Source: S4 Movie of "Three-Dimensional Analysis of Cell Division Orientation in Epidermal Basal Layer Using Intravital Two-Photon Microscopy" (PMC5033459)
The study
The authors image skin non-invasively in living, anaesthetised adult hairless mice with a two-photon microscope, and compare epidermal structure and basal cell division between the dorsum, ear, hind paw and tail.

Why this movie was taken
It follows one basal cell in untreated hind paw epidermis of an R26H2BEGFP hairless mouse. All nuclei carry histone H2B-EGFP (green), so chromatin is visible but cell membranes are not. Magenta is taken to be the second harmonic signal from dermal collagen (colour not stated in the text); basal cells lie just above it. Left: a single optical section at 32 µm below the skin surface, scale bar 5 µm; the caption calls it the x-y plane, although the printed axes read x and z. Right: 3D reconstruction, with depth marked from 0 (skin surface) to 60 µm; red arrows mark the cell being followed. One frame every 3 min, clock printed from 0 to 60 min.

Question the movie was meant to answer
What does the chromatin of this basal cell do over the hour, and how is any movement oriented relative to the basement membrane?

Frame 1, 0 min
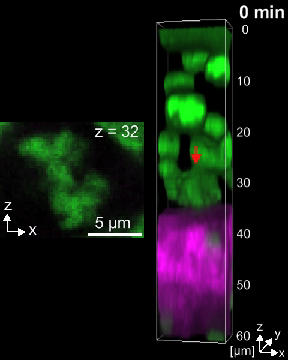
The hind paw epidermis is a stratified sheet renewed from below: basal keratinocytes sit on the basement membrane, divide, and supply cells that differentiate and move up until they are shed from the cornified surface. Here H2B-EGFP marks nuclei stacked from a few µm below the surface to about 35 µm, where the presumed collagen signal of the dermis begins, and the followed cell lies just above that boundary. The basement membrane is unlabelled and must run close to it.

In other work, a division parallel to this membrane tends to keep both daughters basal, whereas a perpendicular one can place a daughter suprabasally. The spindle sets that axis, but it is invisible here, so the chromosomes must report it.

The followed cell has probably entered mitosis and reached prometaphase. Its chromatin forms a bent, branched mass with blunt arms, about 8–9 µm across, separated by dark gaps, rather than filling a smooth-edged nucleus. That fits condensed chromosomes not yet aligned on a metaphase plate. Late prophase is possible, since the nuclear envelope is unlabelled, and one section of an irregular interphase nucleus is not fully excluded. No division axis can be read yet; alignment into a plate would support the mitotic reading.

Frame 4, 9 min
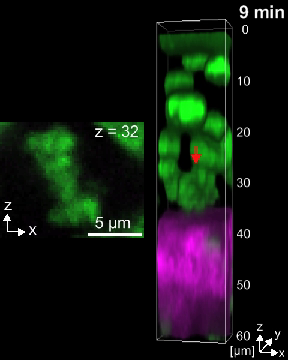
The followed cell is probably gathering its chromosomes toward the spindle equator, moving from prometaphase toward metaphase. At 3 min the chromatin is still branched, and at 6 min a dark gap crosses it near one end. By 9 min the side arm has faded to a trace and most of the mass forms a bar about 10 µm long and 2–3 µm wide at its middle, with knobs at both ends that suggest chromosomes not yet aligned. In other cells, kinetochore microtubules and motors drive such congression within minutes. Neighbouring nuclei keep their shapes, so this remodelling belongs to this cell and makes an irregular interphase nucleus less likely, although the whole tissue moved just over 1 µm in depth between 3 and 9 min, so the section may cut a slightly different level.

The section must lie in the plane of the epidermis, despite its printed axes: it contains no dermal collagen, although the chromatin sits only a few µm above it. A plate seen edge-on would then put the spindle roughly parallel to the basement membrane. That is provisional, because the plate is incomplete and its tilt in depth is unclear. The chromatin remains just above the dermis and no sister separation is visible.

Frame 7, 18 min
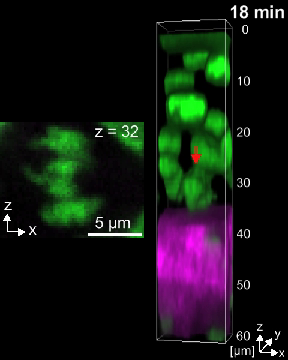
The followed cell is in late prometaphase or metaphase, still adjusting its chromosomes around the spindle equator. Its chromatin keeps a length of about 10 µm but rearranges from frame to frame: it is again crooked and branched at 12 min, a lump at one end is set off by a gap at 15 min, and by 18 min three lumps lie in line, with a thin arm projecting sideways. The tissue sits at the same depth at 9 and 15 min, so the new gap is a real rearrangement. These gaps fall along the bar and change within 3 min, so they don't look like sister separation. A ragged outline needn't mean unaligned chromosomes: in a dorsal basal cell filmed in the same study, a similarly crooked, gapped bar lasted nearly an hour before the sisters parted, so some projections may be arms of chromosomes already at the equator.

Within the tissue plane the bar's axis turns by nearly 20°, most of it between 15 and 18 min, through spindle rotation or simply chromosome rearrangement. In the reconstruction the mass looks narrower by 18 min, fitting gathering into an upright plate, which would still favour a spindle roughly parallel to the basement membrane. In other cells, unattached kinetochores sustain the spindle checkpoint and delay anaphase; that may explain the wait here, but neither is labelled.

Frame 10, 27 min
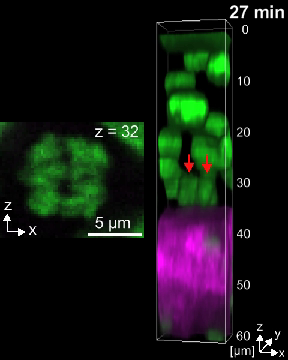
The followed cell has entered anaphase, and its sister chromatids are being pulled apart roughly parallel to the basement membrane. At 21 min the chromatin is still one crooked bar; by 24 min it has broadened to about 6 µm across its long axis, and by 27 min it forms two masses whose centres lie roughly 4 µm apart. Unlike the earlier gaps, this one runs lengthwise between two similar halves, as sister separation predicts, so anaphase probably began between 21 and 24 min. The bar never became a tight, straight plate in this section, so at least some of the earlier projections were probably arms of chromosomes already held at the equator.

In other cells, satisfying the checkpoint activates APC/C, freeing separase to cut cohesin so that microtubules can separate the sisters. Chromatin still bridging the gap is probably trailing arms or blur.

In the reconstruction both sets lie side by side, just above the dermis, which supports the spindle axis suggested by the bar. Cytokinesis and daughter fate cannot be read yet.

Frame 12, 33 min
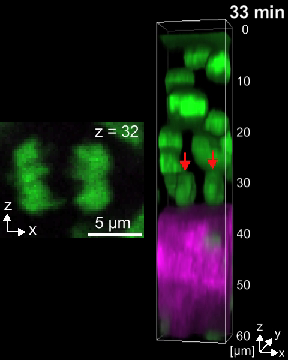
The followed cell is now in late anaphase, and its sister sets have come fully apart. Their centres move from about 4 µm apart at 27 min to 5 µm at 30 min and between 5.5 and 6 µm at 33 min. In other cells, kinetochore microtubules shortening toward the poles and an elongating spindle share this work; without labelled poles their contributions can't be told apart here.

Thin strands still link the sets at 30 min, but by 33 min a clear gap remains, with only tapered projections reaching inward. This supports reading the earlier links as chromosome arms dragged behind their leading centromeres, and argues against a persistent chromatin bridge in this section.

Each set is a slab about 6–7 µm long, and both stand upright at the same depth beside the dermis, so separation stays roughly parallel to the basement membrane. The sets haven't rounded into daughter nuclei, and any cleavage furrow would be invisible.

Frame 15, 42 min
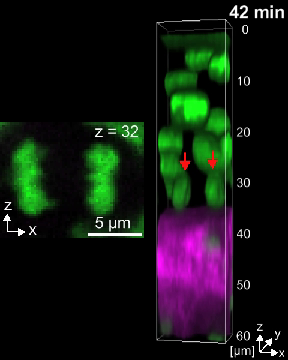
The followed cell is finishing anaphase and probably entering telophase: its sister sets still separate, but more slowly, while each draws its chromosomes together. Their centres go from about 5.7 µm apart at 33 min to 6.8 µm at 42 min, roughly 0.1 µm/min against about 0.3 µm/min earlier.

The clear gap widens more than the outer edges move apart, because trailing arms are pulled in: the set whose inner face was notched and broad at 33 min is a smoother, narrower bar about 2.5 µm wide by 42 min, and its sister keeps one short projection. Both stay nearly 7 µm long. H2B-EGFP in both sets becomes about 15% brighter per area, with little change in a nucleus higher in the epidermis, which fits chromatin packing more tightly, though a small depth shift could add to it. Other work disagrees on whether this is true compaction: live imaging put maximal compaction in late anaphase, but electron microscopy of human cells found chromosomes already swelling then (PMC11346515). Sets drawn into one mass could brighten either way.

Remaining separation probably reflects spindle elongation or daughter cells moving apart. Both sets stay beside the dermis at matching depth, so the division remains planar. Neither has swollen into a rounded nucleus, and cytokinesis remains unseen.

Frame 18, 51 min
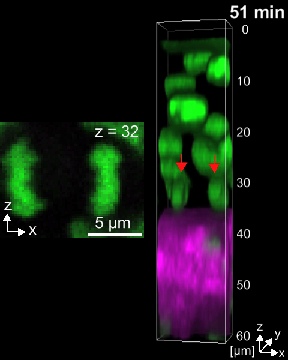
The two sister chromatin sets are still moving apart slowly, and probably belong to a late anaphase or telophase cell. Their centres go from about 6.8 µm apart at 42 min to 7.8 µm at 51 min, still roughly 0.1 µm/min. Spindle elongation or movement of the forming daughters could drive this.

Both sets remain compact, about 7 µm long and 2–2.5 µm thick, and their H2B-EGFP is at its brightest per area at 45–48 min, so decondensation into rounded nuclei isn't visible nearly half an hour after anaphase began. In cultured HeLa cells lamin B1 already surrounds the chromosomes about 15 min after anaphase onset (PMC12669695); an envelope could be present here unseen, so only the lack of swelling is clear. Dorsal basal cells filmed in the same study also keep narrow daughter chromatin well beyond this time, so cool paws alone are an unlikely explanation. One sister keeps a short projection, about 1 µm long, throughout, so at least one arm or edge of the set isn't being drawn in further.

By 51 min the sets bow slightly, with their ends toward each other. Peripheral arms may lag, or the chromatin may lie against a rounded polar cortex.

Both sets stay beside the dermis at similar depth, keeping the division planar; cytokinesis and daughter fate remain unreadable.

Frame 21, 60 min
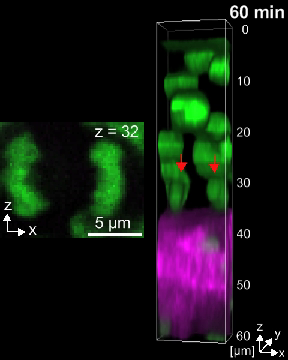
The daughter chromatin has probably settled into telophase. The sister sets stop separating: their centres reach about 8.1 µm apart at 54 min and stay near 8 µm through 60 min, so spindle elongation has probably ended or the forming daughters have met resistance from their neighbours.

The bowing seen at 51 min deepens until both sets are crescents, hollow toward each other. Lagging peripheral arms should be drawn in with time, so this weakens that explanation and favours chromatin settling against each daughter's rounded polar cortex, although membranes are unlabelled. From 51 to 60 min each crescent also lengthens by about 0.5 µm, becomes softer-edged and loses roughly 14% of its H2B-EGFP brightness per area. Its total signal hardly changes and the tissue sits at the same depth, so the chromatin is probably spreading, as early decondensation predicts, rather than bleaching or leaving the section. Neither is yet a rounded interphase nucleus.

Both sets end beside the dermis at similar depth, so over the hour the chromosomes gathered, split and moved apart roughly parallel to the basement membrane. Both daughters therefore start in basal positions; completed cytokinesis and later fate remain unseen.

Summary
Hind paw epidermis renews itself from basal keratinocytes, which divide on the basement membrane and supply cells to the layers above. In this hour one basal cell, seen through its H2B-EGFP chromatin, went through most of mitosis just above the dermis. From 0 to about 21 min its chromosomes were condensed, first as a branched mass and then as a crooked bar about 10 µm long, as expected while a spindle gathers them toward its equator. Anaphase probably began between 21 and 24 min. Two sister sets were distinct by 27 min and had a clear gap between them by 33 min. Their centres separated at about 0.3 µm/min at first, then about 0.1 µm/min, going from roughly 4 µm apart at 27 min to 8.1 µm at 54 min, and then stayed near 8 µm. The sets drew together and brightened until 45–48 min. By 60 min both were dimmer, slightly larger crescents with little change in total signal, probably beginning to decondense in telophase. Neighbouring nuclei kept their general arrangement. The spindle, membranes and cytokinesis were not labelled.

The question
The chromatin gathers into an approximate plate, splits into two similar sets and moves apart roughly parallel to the basement membrane. The movie answers this clearly for chromatin movement. The 18 min frame shows the bar before separation; 27 and 33 min show the sisters parting across its long axis; 42 and 60 min show both sets side by side just above the dermis, their centres matching in depth to within about 1 µm. That puts the axis within roughly 10° of horizontal. In the study's oblique hind paw division the deeper sister lies several µm below the other. The section itself is in the epidermal plane: the study's other movies label the same view x-y, and it contains no dermal collagen, so the printed z is probably a mislabel. A more precise angle can't be given, since the membrane is inferred from presumed collagen signal and depth resolution is limited. Daughter fate is not answered: both start basal, but might not stay there.

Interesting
Mitotic exit looks slow. Over 35 min after anaphase onset, neither set has become a rounded nucleus. Dorsal basal cells in the study's other movies are similarly slow, one still having narrow, curved daughter chromatin more than two hours after its sisters parted, so this isn't peculiar to the paw. Cool skin, anaesthesia, light exposure or normal tissue timing could explain it. I am fairly sure of the delay, not its cause. Filming several cells at controlled skin temperature and different laser doses would test it.

Both sets bend into crescents, hollow toward each other, between 51 and 60 min, and the dorsal cell does the same. Chromatin may be pressing against rounded polar cortex. Bending around the spindle poles is less likely, because when NuMA persists at the poles of cultured cells the chromosome sets bend around them (PMC12669695), which should hollow the outer face instead. The shape is clear; the cause is a guess. Membrane and centrosome markers would distinguish these.

The bar turned by about 25° within the tissue plane over the first 18 min, and then lay across the later separation axis. That turn says nothing about tilt, but the sisters were level from early anaphase and stayed so. In embryonic epidermis, 30–40% of divisions enter anaphase obliquely and correct their angle, mostly within 30 min (PMC6959978); this cell showed no such correction, so its planar axis was probably set before anaphase. Confidence is moderate from one cell. Imaging tubulin together with the cortical orientation proteins LGN or NuMA, from prophase onward, would test it.

